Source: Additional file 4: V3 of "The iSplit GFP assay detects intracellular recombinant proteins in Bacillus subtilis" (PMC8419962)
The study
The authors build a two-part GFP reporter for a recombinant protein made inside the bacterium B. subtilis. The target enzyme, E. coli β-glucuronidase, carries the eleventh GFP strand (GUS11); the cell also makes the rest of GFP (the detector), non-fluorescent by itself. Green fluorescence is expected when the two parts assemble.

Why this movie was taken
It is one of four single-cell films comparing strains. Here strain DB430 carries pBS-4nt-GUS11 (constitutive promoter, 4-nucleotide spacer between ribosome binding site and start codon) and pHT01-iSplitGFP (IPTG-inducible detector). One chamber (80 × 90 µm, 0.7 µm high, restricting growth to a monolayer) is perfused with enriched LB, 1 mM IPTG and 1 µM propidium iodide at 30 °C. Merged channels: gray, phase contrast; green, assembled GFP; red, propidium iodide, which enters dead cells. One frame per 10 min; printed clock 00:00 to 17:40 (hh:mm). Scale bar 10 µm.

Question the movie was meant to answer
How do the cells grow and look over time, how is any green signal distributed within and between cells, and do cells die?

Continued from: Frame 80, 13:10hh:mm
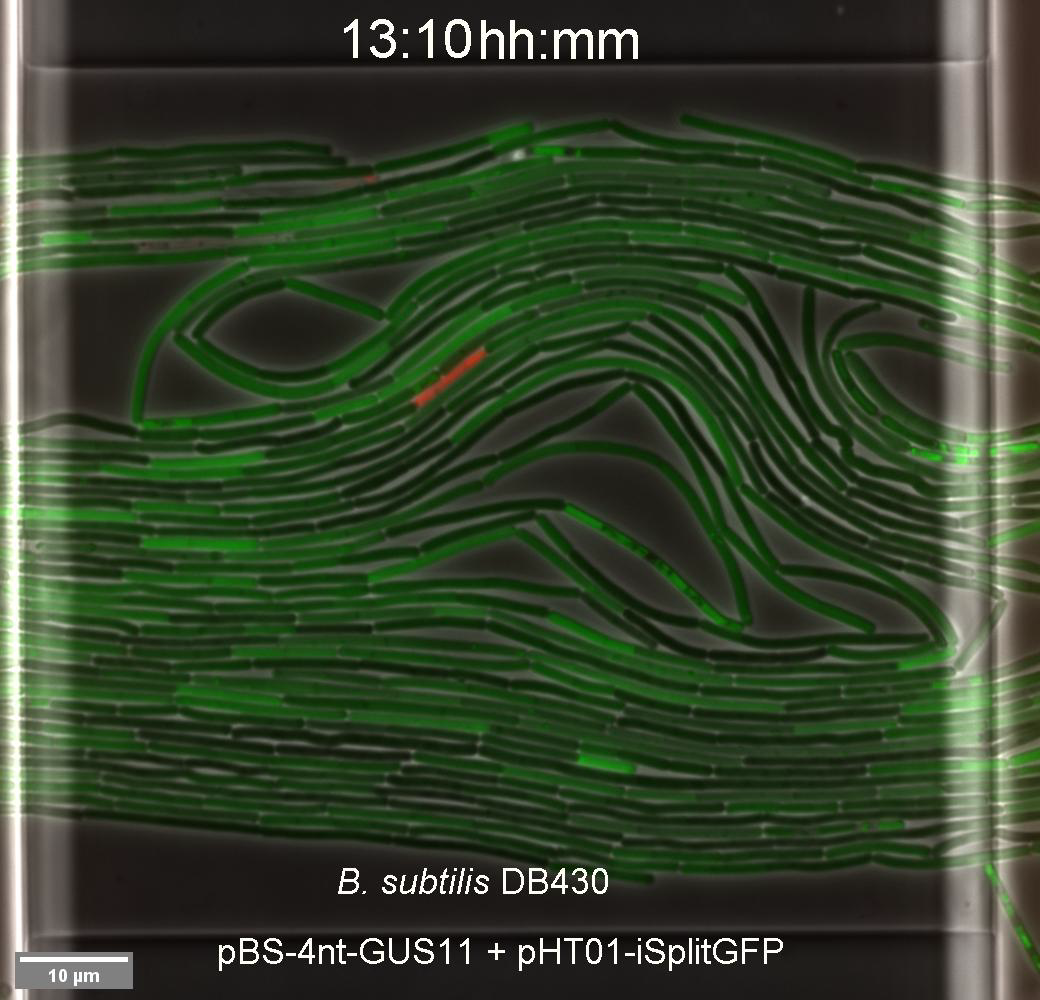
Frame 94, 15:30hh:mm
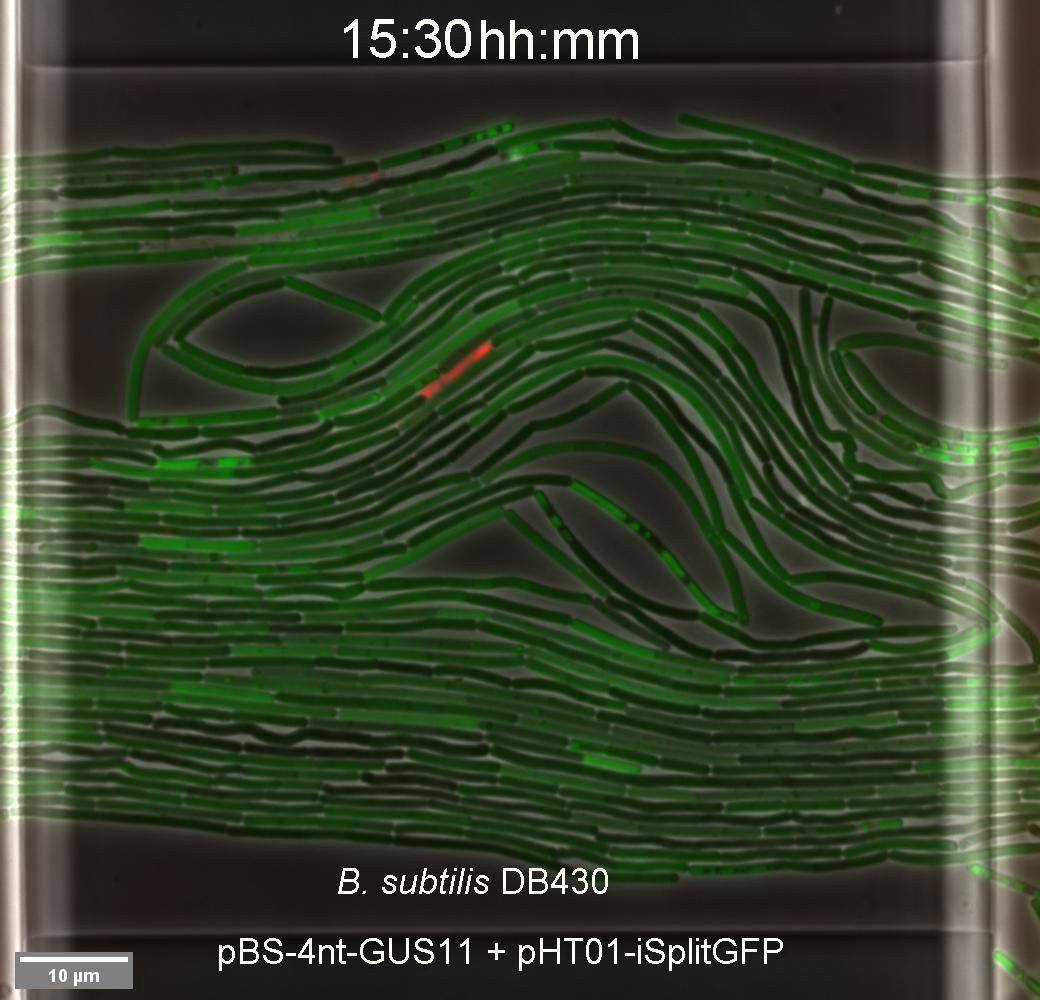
GFP reorganisation spreads to more cells while some chains still elongate slowly and total GFP stays flat. The blocky chain in the central gap keeps its pattern, so this is a lasting state. A free chain end at the upper edge goes from nearly uniform GFP to patches by 14:30 and beads by 14:50, a bright cell in the middle bundle becomes clumped between 14:30 and 15:00, and the chain beside the first blocky one is banded by 15:30. Because these cells lie in open gaps and in dense bundle alike, local packing is an unlikely cause. GUS11 aggregation or a rearranged, stressed cytoplasm both remain possible, and the dark intervals could be nucleoids or non-fluorescent inclusions. In the companion films, the 8-nucleotide GUS11 strain shows many such blocky cells, whereas sfGFP cells stay smooth even when very bright, which points to GUS11 or its assembly with the detector rather than to GFP load in general.

GFP-poor chains in the lower bundle become wavier from about 14:00, and a hairpin pushes out through one opening. Residual elongation against neighbours probably drives both, consistent with low-reporter cells growing longer.

The latest dead segment stays strongly propidium-positive, so its nucleic acids persist. No new conspicuous death appears, and the blocky cells remain unstained.

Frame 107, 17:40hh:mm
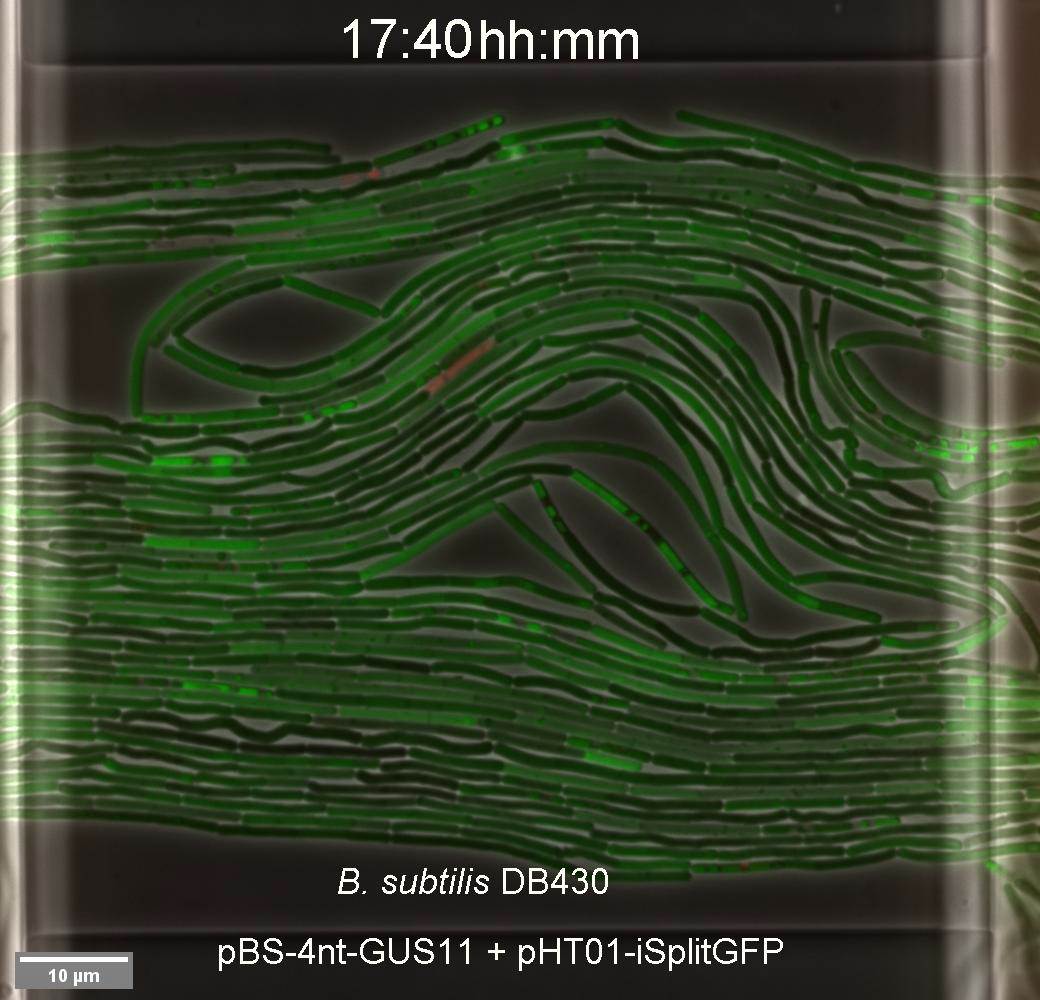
Elongation has almost ceased, yet GFP keeps moving from a diffuse to a clumped state inside individual cells. In the lower bundle, a GFP-rich cell that was nearly uniform at 15:30 becomes patchy by 16:10 and splits into discrete bright blocks by 16:40; another chain nearby develops foci by about 17:00 to 17:20. Without obvious growth or a large GFP increase, redistribution of existing protein, probably GUS11 aggregation or cytoplasmic rearrangement, fits better than new synthesis. A similarly bright cell in the middle bundle stays smooth, so reporter content alone does not set the switch. The first blocky chain keeps its pattern.

GFP-poor chains in the lower bundle buckle further, suggesting slight residual elongation.

The last dead segment loses propidium iodide signal, clearly by 16:40, so its nucleic acids now seem to degrade or leak out, as in earlier deaths. No conspicuous new death appears; most cells end the film intact, barely growing and unequally loaded with assembled GFP.

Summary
*B. subtilis* makes GUS11 continuously and the detector once IPTG relieves LacI repression; strand 11 completes the GFP barrel, so fluorescence reports assembled, accessible GUS11. A few long, probably septated chains start at 00:00 and grow fourfold by 02:00, buckling into loops and pushing out of both openings. GFP rises first in one chain at about 00:20-00:40 and stays low during fast growth, probably through dilution. By 05:40 a GFP-rich cell that has stopped elongating turns abruptly from smooth to clumped. From 06:30 GFP climbs steeply across the population, before movement drops at 07:20-07:30. After a single abrupt shift of the bundle at 09:00-09:10, growth almost ceases, and GFP levels off at about 12:00. GFP content diverges between linked cells, and from 12:10 more cells become blocky, continuing to about 17:20. Segments die between 02:30 and 13:00, staining with propidium iodide or lysing; stained ones later fade, probably as nucleic acids degrade or leak out. Most cells end intact, barely growing.

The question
The movie answers the descriptive question clearly for this chamber and the causes only partly. Cells grow as long chains, doubling about hourly at first, still vigorously at 06:40, and very little after 07:30. Assembled GFP is faint at 04:20, widespread but uneven by 08:30, and strongly unequal between neighbours later. It is mostly diffuse, with clumps or blocks in a minority at 06:40, 13:10 and 17:40. Some cells die, but they are few. The companion films help: empty-vector cells also form chains and die, so neither needs the reporter. Empty-vector and sfGFP cells keep moving when both split-reporter strains stall, so reporter load may contribute to the arrest. With one chamber per strain, this is suggestive only.

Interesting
1. Diffuse GFP becomes clumps or blocks within about 10 minutes (05:30-05:40 in one cell, 12:30-12:40 in one chain), and later in others, without propidium uptake. The 8-nucleotide strain shows many such cells and sfGFP cells stay smooth, which favours GUS11 aggregation, perhaps shaped by nucleoids: aggregates in B. subtilis are positioned by nucleoid occlusion [PMC10536567]. The switch is certain, its cause is not. A DNA stain, an IbpA-type aggregate marker and photobleaching recovery would test it.

2. GFP roughly doubles between 06:30 and 07:20 while chains still move at their earlier pace, then growth stalls. Lost dilution cannot start that rise, so synthesis, assembly or maturation must quicken (fairly sure). Whether the load then slows growth is a guess. Single-cell elongation and GFP, with the detector induced at different times or levels, would test this.

3. Several cells die without conspicuous prior GFP, sometimes as consecutive segments with stained clouds that suggest released nucleic acids. The first to die was GFP-positive, but empty-vector cells also die, so lineage, autolysis or prophage induction may matter more than load; the cause is a guess. GFP-poor cells could still carry unassembled or hidden GUS11. Lineage tracking, a tag on total GUS11, and autolysin or prophage deletions would test this.

